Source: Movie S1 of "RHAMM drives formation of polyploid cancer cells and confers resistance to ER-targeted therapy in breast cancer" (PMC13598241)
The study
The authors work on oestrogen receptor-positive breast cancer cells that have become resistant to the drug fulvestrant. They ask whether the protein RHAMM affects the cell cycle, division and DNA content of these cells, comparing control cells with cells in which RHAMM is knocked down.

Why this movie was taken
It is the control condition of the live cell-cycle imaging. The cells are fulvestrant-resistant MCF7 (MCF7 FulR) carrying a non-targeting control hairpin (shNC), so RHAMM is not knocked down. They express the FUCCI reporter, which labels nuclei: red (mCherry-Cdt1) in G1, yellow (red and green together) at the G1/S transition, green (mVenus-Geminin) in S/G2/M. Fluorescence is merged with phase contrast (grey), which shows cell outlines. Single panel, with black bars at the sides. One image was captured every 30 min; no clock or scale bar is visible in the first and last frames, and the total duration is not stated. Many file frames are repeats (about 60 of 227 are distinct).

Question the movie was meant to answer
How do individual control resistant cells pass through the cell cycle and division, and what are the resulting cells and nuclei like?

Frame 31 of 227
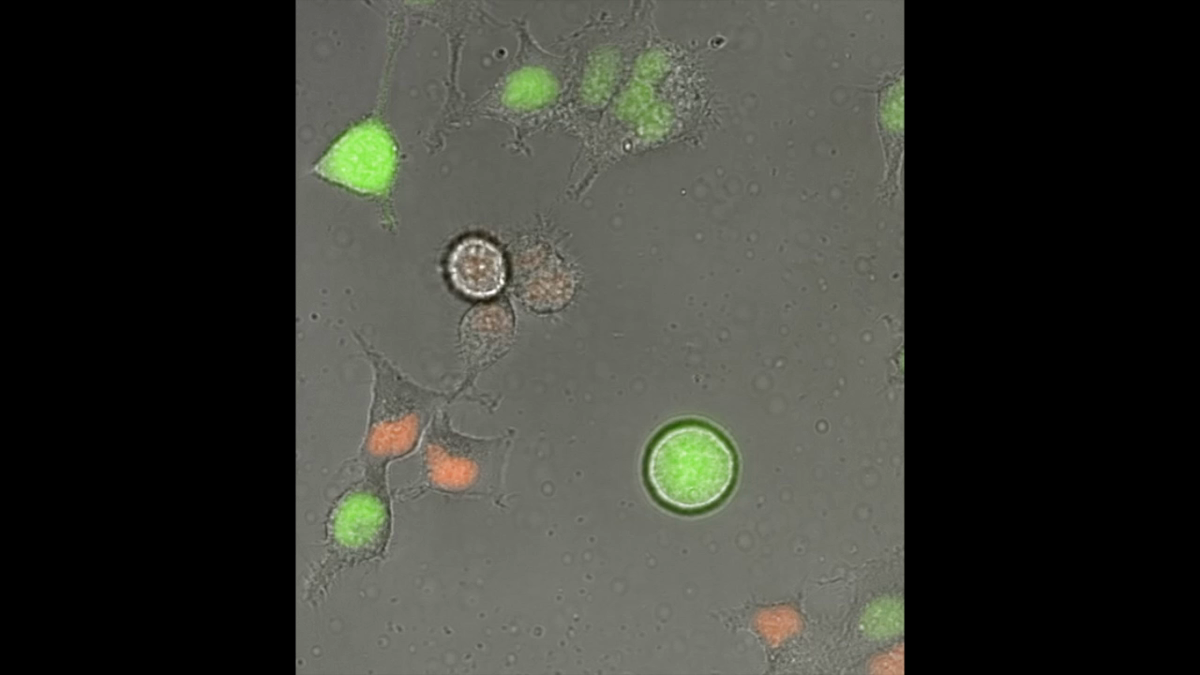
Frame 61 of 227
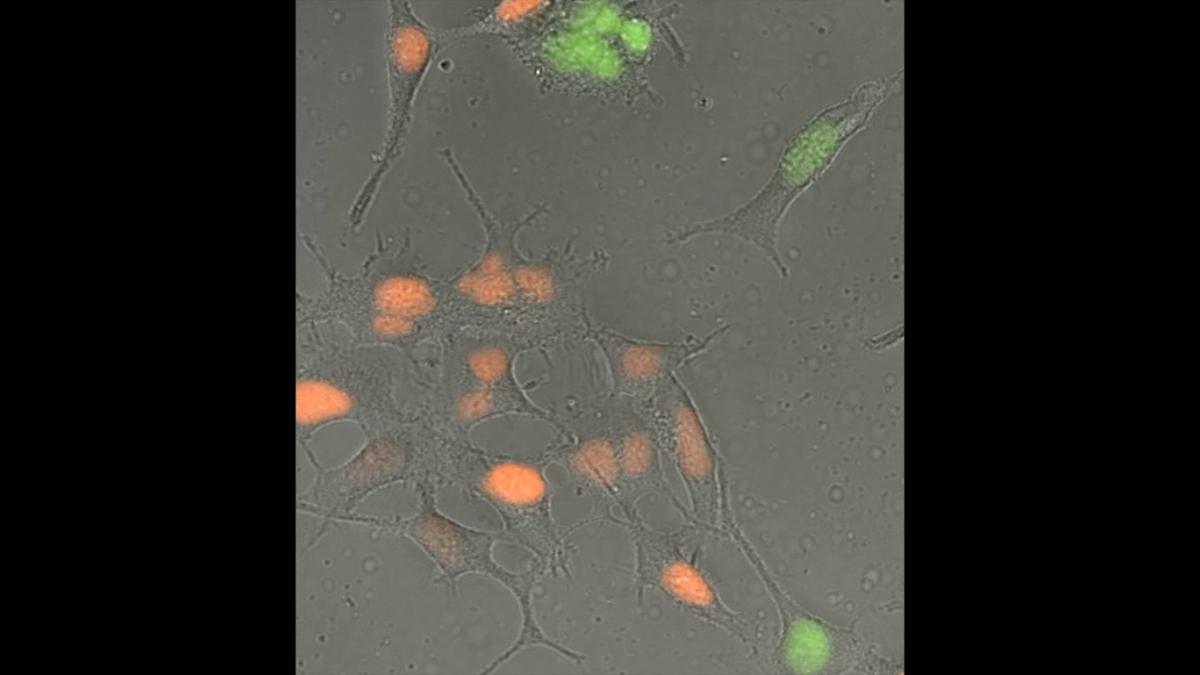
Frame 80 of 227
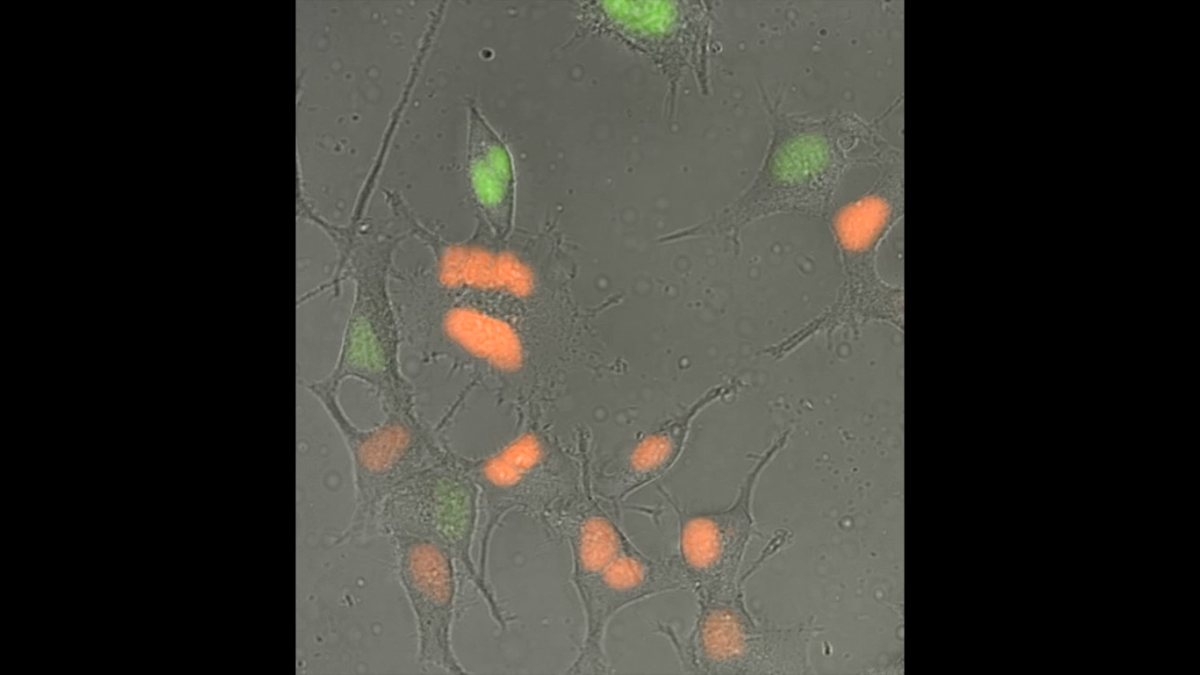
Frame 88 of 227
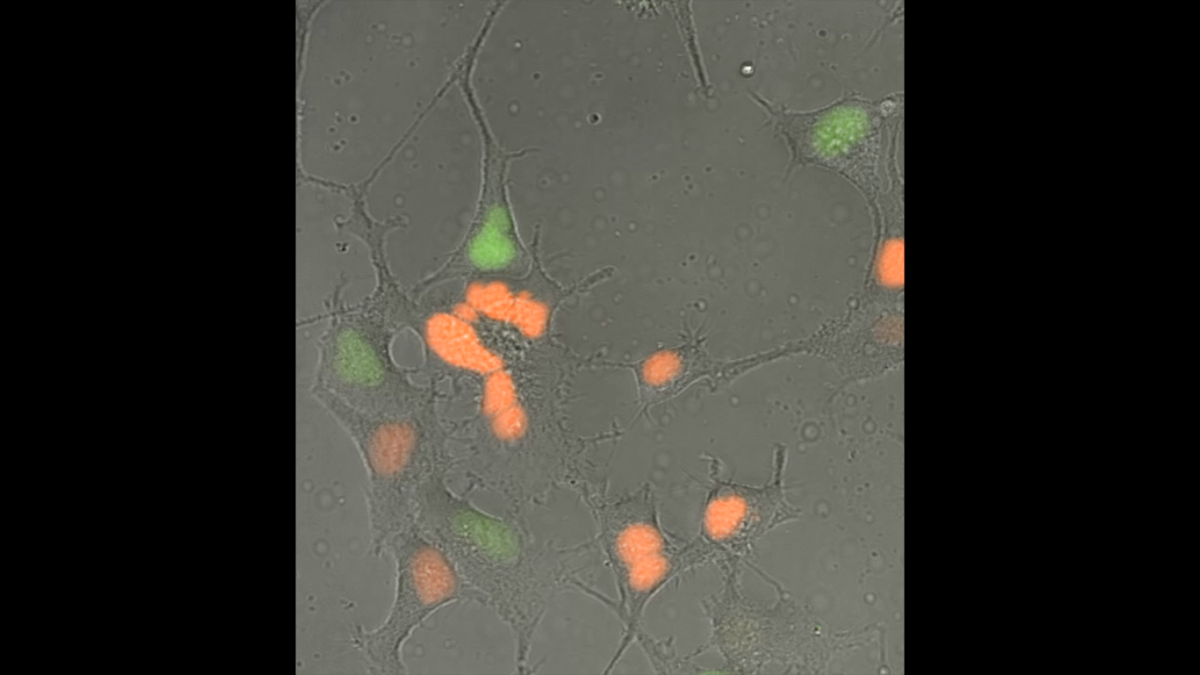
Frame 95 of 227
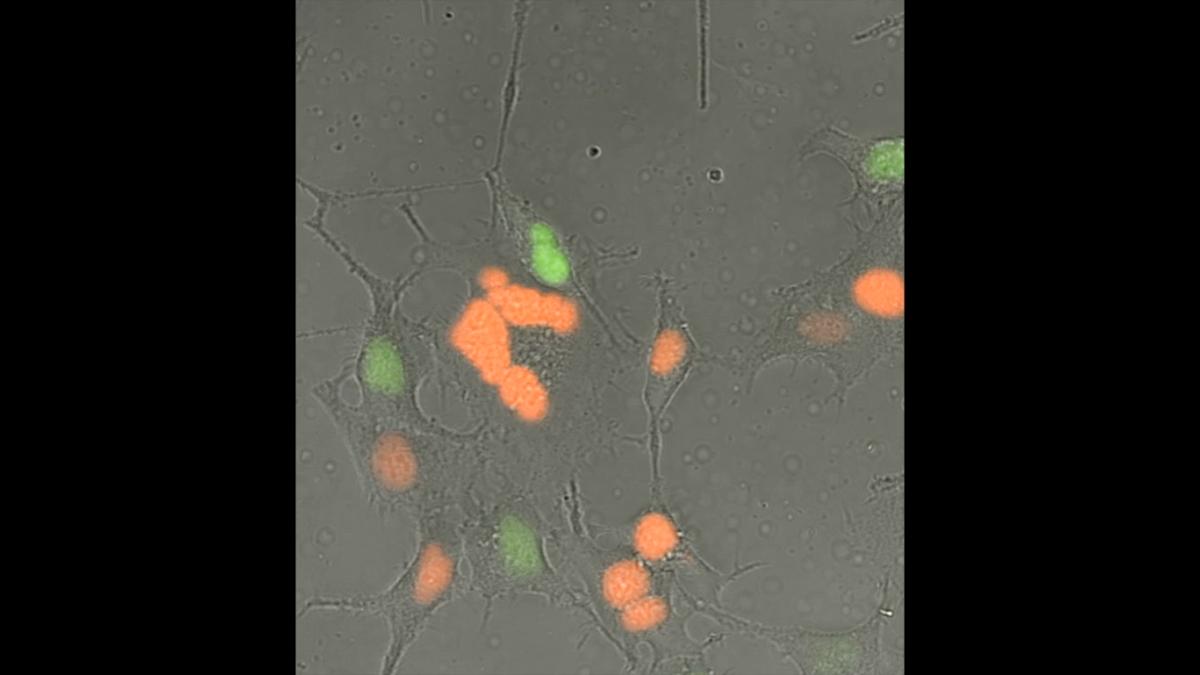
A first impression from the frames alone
A four-way division is undone in steps: the daughters re-merge and then cycle as one multinucleate cell. Seen: one mitotic cell becomes four bodies. Two rejoin within about half an hour. The remaining daughters spread apart, and over about 8 h their Cdt1-positive nuclei gather in one broad cytoplasm with no visible internal boundary. All the nuclei then gain Geminin at about the same time. Known: multipolar divisions can be followed by daughter fusion (PMC4891019). Inference: unfinished abscission left bridges that reopened. This would recover the whole genome from a division that should scatter it, and the cell would re-enter the cycle with more nuclei than before. True fusion or tight overlap is possible without a membrane marker.

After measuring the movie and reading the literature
Daughters of a four-way division merge back together
In one filmed case, a large drug-resistant breast cancer cell pinched into four parts, spread out as three cells, and over about eight hours these appeared to flow back into one many-nucleus cell that moved through the cell cycle together and rounded up to divide again.

What cannot be tested comes first: no movie here has a membrane marker, midbody marker or dye transfer, DNA was not measured, and complete re-merger was seen in one cell only, out of four giant-cell divisions followed in S1, S4 and S5.

In that cell the sequence is clear. A round binucleate mother becomes four bodies within one 30 min image and three by the next. Three flattened, red (G1) daughters then lie apart with their own outlines for four to five hours, touching by processes. The two upper ones run together at step 17; the lower one joins at step 22, about eight hours after cleavage. Nuclear areas account for all three daughters.

Is it one cell or a pile? The nuclei change from red to green nearly together: segmented lobes differ by at most 0.04 in Geminin fraction, finer tiles by 0.04-0.09, with small lobes lagging by about one image. The same field holds a second giant cell whose three daughters stayed apart; one of them ran ahead, though the other two kept in step. The merged cell rounded up as one. Against this, Cdt1 signals already matched before the second merger and converged in unmerged siblings too, so they do not show mixing. I put merger at about 85%. Reopening of unfinished bridges is a reasonable cause but untested, and fusion of fully cut sisters remains possible.

Elsewhere, S5 shows one three-lobed furrow rounding up again, although the text says three daughters. S4 shows one partial case: the two largest of about five daughters lose their border while three stay apart. S3's rosette cell divides in two without re-merger in the short time left. S2, labelled knockdown, cannot test absence: its frame 214 shows the same cells at the same moment as S1, correlation 0.987. Which label is right cannot be told from the files.

The paper titles Movie S1 as polyploid cell formation by cytokinesis failure, without the stepwise merger in the passages read. Fig. S4L does not show it; Fig. 3 could not be opened. The kind of event is known: PMC4891019 shows four daughters of a multinucleated cell fusing back to one, and regression after 4-16 h; PMC3071733 shows similar mergers. What remains is one well-timed example in endocrine-resistant breast cancer cells, with late merger and follow-up to the next mitosis.

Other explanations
1. Fusion of fully separated sisters: about 25%. Looks the same without a midbody marker; PMC4891019 describes both.
2. Tight overlap of separate but synchronous cells: about 12%. For: two of three unmerged siblings were also in step; small lobes lag slightly. Against: no visible border in phase and one joint mitotic rounding.
3. Never truly separated (one cell with deep clefts): about 10%, overlapping with the main explanation. Against: distinct outlined territories for about 4-5 h.
4. Splice, playback or tracking error: under 3%. Frame changes are regular through the event; the one larger jump is at f188.

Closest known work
PMC4891019 (opened), nearest: a multinucleated LC-HK2 cell enters multipolar mitosis and makes 4 daughters that fuse into one multinucleated cell (Fig. 3C); regression after 4-16 h, in some cases after the bridge seemed resolved; products continue cycling; Septin 9 mislocalised. Differs: chrysotile treatment, lung and RPE-1 cells, four-daughter fusion was early. Left as new: one timed example in fulvestrant-resistant MCF7, with fusion after hours as spread G1 cells and FUCCI follow-up to the next mitosis.
PMC3071733 (opened): four anaphase daughters merge into two; two of three fuse. Differs: chrysotile, early fusion.
PMC13325660 (opened): tripolar mitosis, cytokinesis failure and polyploidy without drug. Differs: tripolar, studied by omics.
PMC6721694 (opened): heated MCF-7; cytokinesis failure and cell fusion give polyploid cells. Differs: not shown to undo a multipolar division in passages read.
PMC9957731 (opened): multipolar endomitosis with FUCCI; dissolving membranes of inner cells. Differs: ovarian cancer organoids.

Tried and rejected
Cdt1 equalisation as proof of mixing: rejected, since it preceded the second merger and also occurred in unmerged siblings. Lobe synchrony within 0.04 as a final figure: widened to 0.04-0.09 by finer tiles. Midbody detection: not resolvable. Nuclear area as DNA content: not valid. S2 as a negative control: rejected. Two matching scripts gave no output; a coarse search gave uneven matches of 0.54-0.93.

